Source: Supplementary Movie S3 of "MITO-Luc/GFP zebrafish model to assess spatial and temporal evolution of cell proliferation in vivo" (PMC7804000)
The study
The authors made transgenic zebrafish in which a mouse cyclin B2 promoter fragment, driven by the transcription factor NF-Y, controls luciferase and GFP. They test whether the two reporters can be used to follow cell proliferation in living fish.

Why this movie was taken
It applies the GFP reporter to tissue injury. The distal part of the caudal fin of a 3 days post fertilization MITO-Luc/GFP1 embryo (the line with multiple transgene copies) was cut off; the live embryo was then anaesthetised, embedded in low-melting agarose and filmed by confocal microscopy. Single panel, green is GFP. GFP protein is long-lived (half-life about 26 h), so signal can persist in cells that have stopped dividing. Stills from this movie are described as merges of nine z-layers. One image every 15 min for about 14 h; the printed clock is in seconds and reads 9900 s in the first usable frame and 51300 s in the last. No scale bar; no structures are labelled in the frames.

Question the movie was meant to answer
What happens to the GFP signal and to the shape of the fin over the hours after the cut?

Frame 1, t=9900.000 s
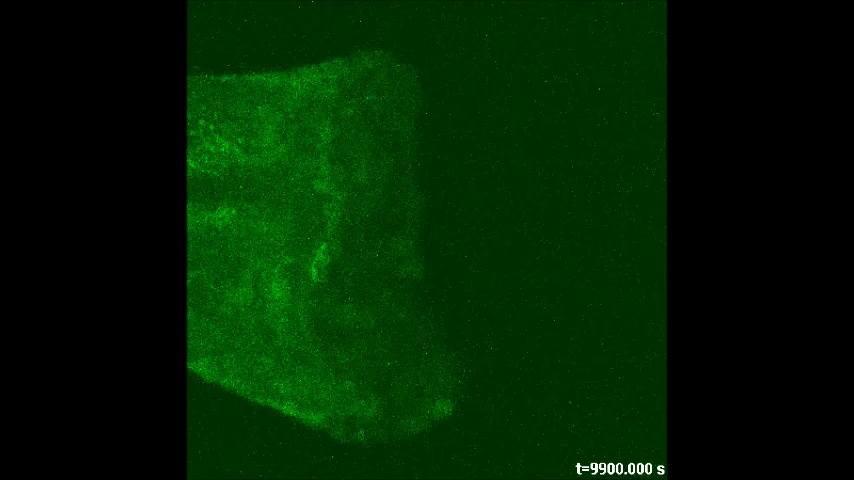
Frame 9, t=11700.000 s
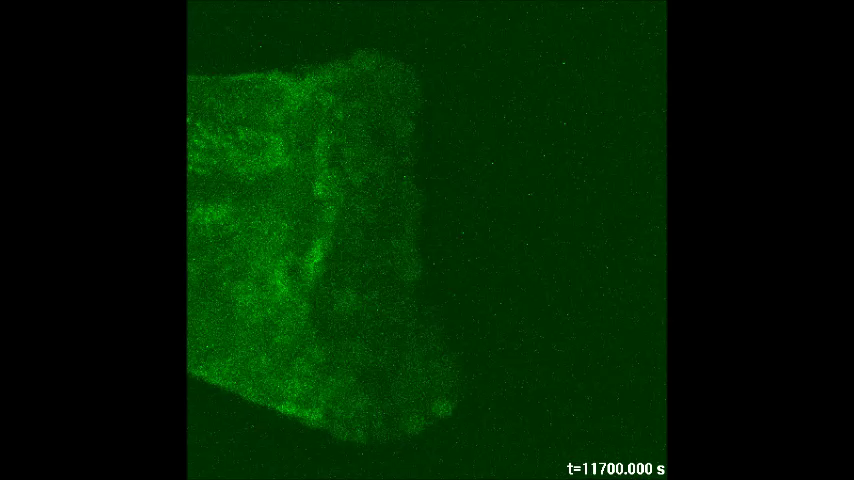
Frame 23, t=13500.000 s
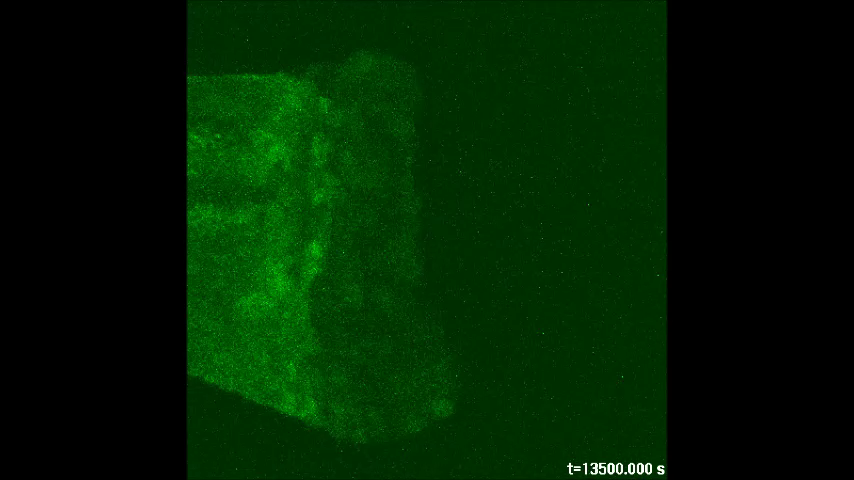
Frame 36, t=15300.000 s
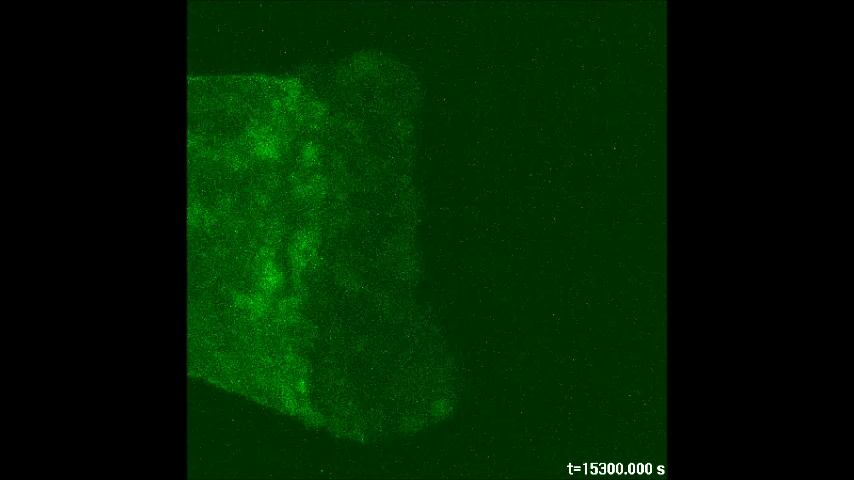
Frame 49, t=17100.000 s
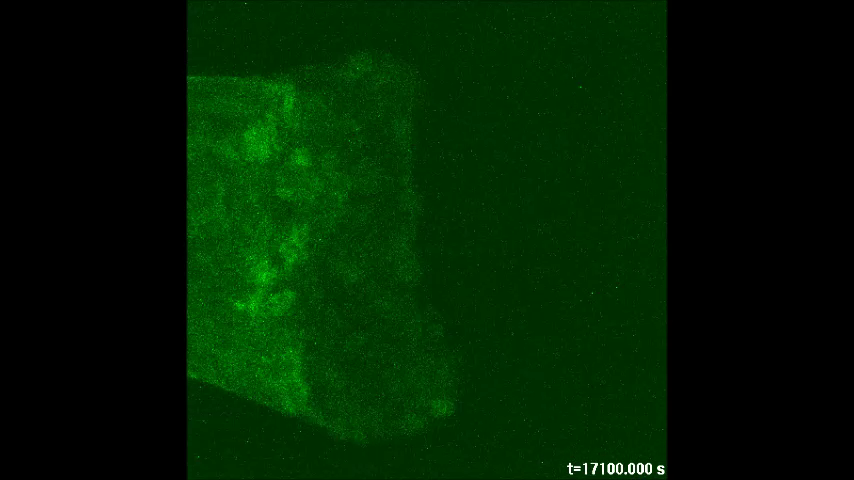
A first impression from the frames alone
The outer fold keeps the same outline for about 11.5 h while the tissue inside retracts, drifts and bulges. Seen: the projecting corner, cut edge and upper corner stay essentially in place while internal patches move bodyward and the lobe moves outward. This also argues against drift of the whole field. Inference: the fold is mechanically uncoupled from the trunk. It may be pinned by agarose, held by its actinotrichia, or poorly viable epidermis from which living tissue has withdrawn. If it is non-viable, the lack of regrowth and of a GFP wound rim says little about normal regeneration.

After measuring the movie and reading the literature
Cut fin edge frozen while its core moves
In one larval fish whose tail fin was cut and set in gel, the fin outline stayed within a few pixels for 11.5 hours while midline tissue slid toward the body and a round knob grew behind the edge; an uncut embryo in a sister movie also kept its outline, so the mounting, or a general arrest, may explain the stillness.

Nothing here tests why the fin edge stays still: there is one cut fin, no viability dye, no membrane marker and no fin filmed free of gel. What can be shown is the motion itself.

The outline barely changes for 11.5 hours. In 11 of 11 traced rows the distal edge shifts by no more than 3 px in a fold about 389 px tall, and the area stays within about 1.5%. Fold mottling persists, correlated at 0.34-0.62 after 8 h against 0.12 in the trunk and none in the background. Patch matching, which recovers an added shift, reads about 2 px per 2 h in the fold and 9.5 px in the trunk. Drift does not explain this. The fold is not perfectly still, however: one of eight windows, near the trunk, sums to 26 px bodyward, and one distal window to 19 px sideways.

The moving tissue is narrower than first described. All 12 midline windows move 45-89 px bodyward over 10 h, but the ventral trunk rim stays put. The dorsal and ventral inward step is mostly over in 2 h. The knob advances slowly and then stops. It matches a rounded structure on the body axis in the bright-field inset of Fig 5A; calling it notochord tip is inference.

Movie S2 is the useful comparison. One uncut 19 hpf embryo keeps its curled outline to a median 1 px for about 15 h. A still outline is thus not particular to a wounded fin. The authors embed in 1% agarose, and a tailbud protocol cuts the tail free of agarose before imaging, so gel confinement is the leading account. But the inside of S2 is also rather still, at 0.77-0.87 over 32 images, so arrest fits it too.

A dead fold is possible, not shown. Published fin folds move distally after amputation; this one does not. Fold signal drops in the first hour and then holds, and a corner spot changes shape. Autofluorescence could contribute. Mechanical uncoupling is one reading among several, because graded shear or different depths in a projection would look alike.

The paper's stills show the fixed outline, but its text speaks of blastema growth and migration to the wound. Body shortening and a notochord bead are known after excision through the notochord; only the slow timing beneath a still fold is left as new, in one animal. The practical lesson is that lack of outgrowth in this movie says little about normal regeneration.

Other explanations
1. Whole animal slowed or arrested by anaesthetic, mounting or laser (about 20%). For: S2 is still inside as well as outside; no outgrowth in S3. Against: in S3 the lobe and midline move for hours.
2. Fold of poorly viable or dead epidermis (about 15%). For: persistent texture; no outgrowth, whereas published epidermis moves distally after amputation. Against, weakly: after the first hour fold signal is 13.2-14.9 above background with no decline, while trunk goes 43.3 to 41.0, and lysed cells should lose soluble GFP (inference); the corner spot changes shape and level, 16-29 above background. For it again: fold signal drops from 18.4 to 13.3 in the first hour, which could be loss of cells, withdrawal or bleaching. Autofluorescence is not excluded.
3. Actinotrichia or matrix hold the fold (about 10%). No fibre is visible; nothing here separates it from gel.
4. A real slip plane between fold and axis (about 5% as sole cause). Not shown: midline motion grades down to near zero at the ventral rim, which fits shear or different depths in a projected stack.
5. Drift, repeated frames, fixed camera pattern: rejected.

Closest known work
Nearest: PMC6167316 (opened): tail excision through the notochord gives body shortening (4.4% on average at 2 h) and a notochord bead within minutes. Same: shortening plus a rounded axial knob. Left as new: a knob that rises over hours behind an unmoving fin fold, in one animal.
PMC3527495 (opened): fin-fold amputation; contraction within 1 h, relaxation 1-3 h, then distal epidermal movement faster than controls, and distal migration of mesenchymal cells. Differs: still outline and bodyward midline here.
PMC13096779 (opened): tail cut free of low-melting agarose for imaging; same mounting issue, no wound.
PMC6309551 (opened): cuts at the tail fin or notochord tip contain no notochord tissue and give no wt1b injury response; a small bulge follows needle injury.
PMC6602581 (opened): fin transection, burn and infected wounds; no equivalent motion in the passages read.
PMC2726581 (opened): agarose-drop mounting for 12-48 h imaging; nothing on restricted growth in the passages read.
All others were seen only as search results.

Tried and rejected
A low threshold (background+17) for the inner edge jumped between trunk and fold because fold brightness sits near it; replaced by background+30 and patch matching. Even at +30 the edge jumps in some late images. Gradient-based lobe front was unstable before about image 15, so early values are not used. Drift, repeated frames and fixed-pattern noise were rejected. Conversion to micrometres was rejected: no scale bar, so comparison with published speeds is qualitative. Searches on agarose confinement of fins and embryos gave no paper that tests it on a cut fin; this is not proof of absence.

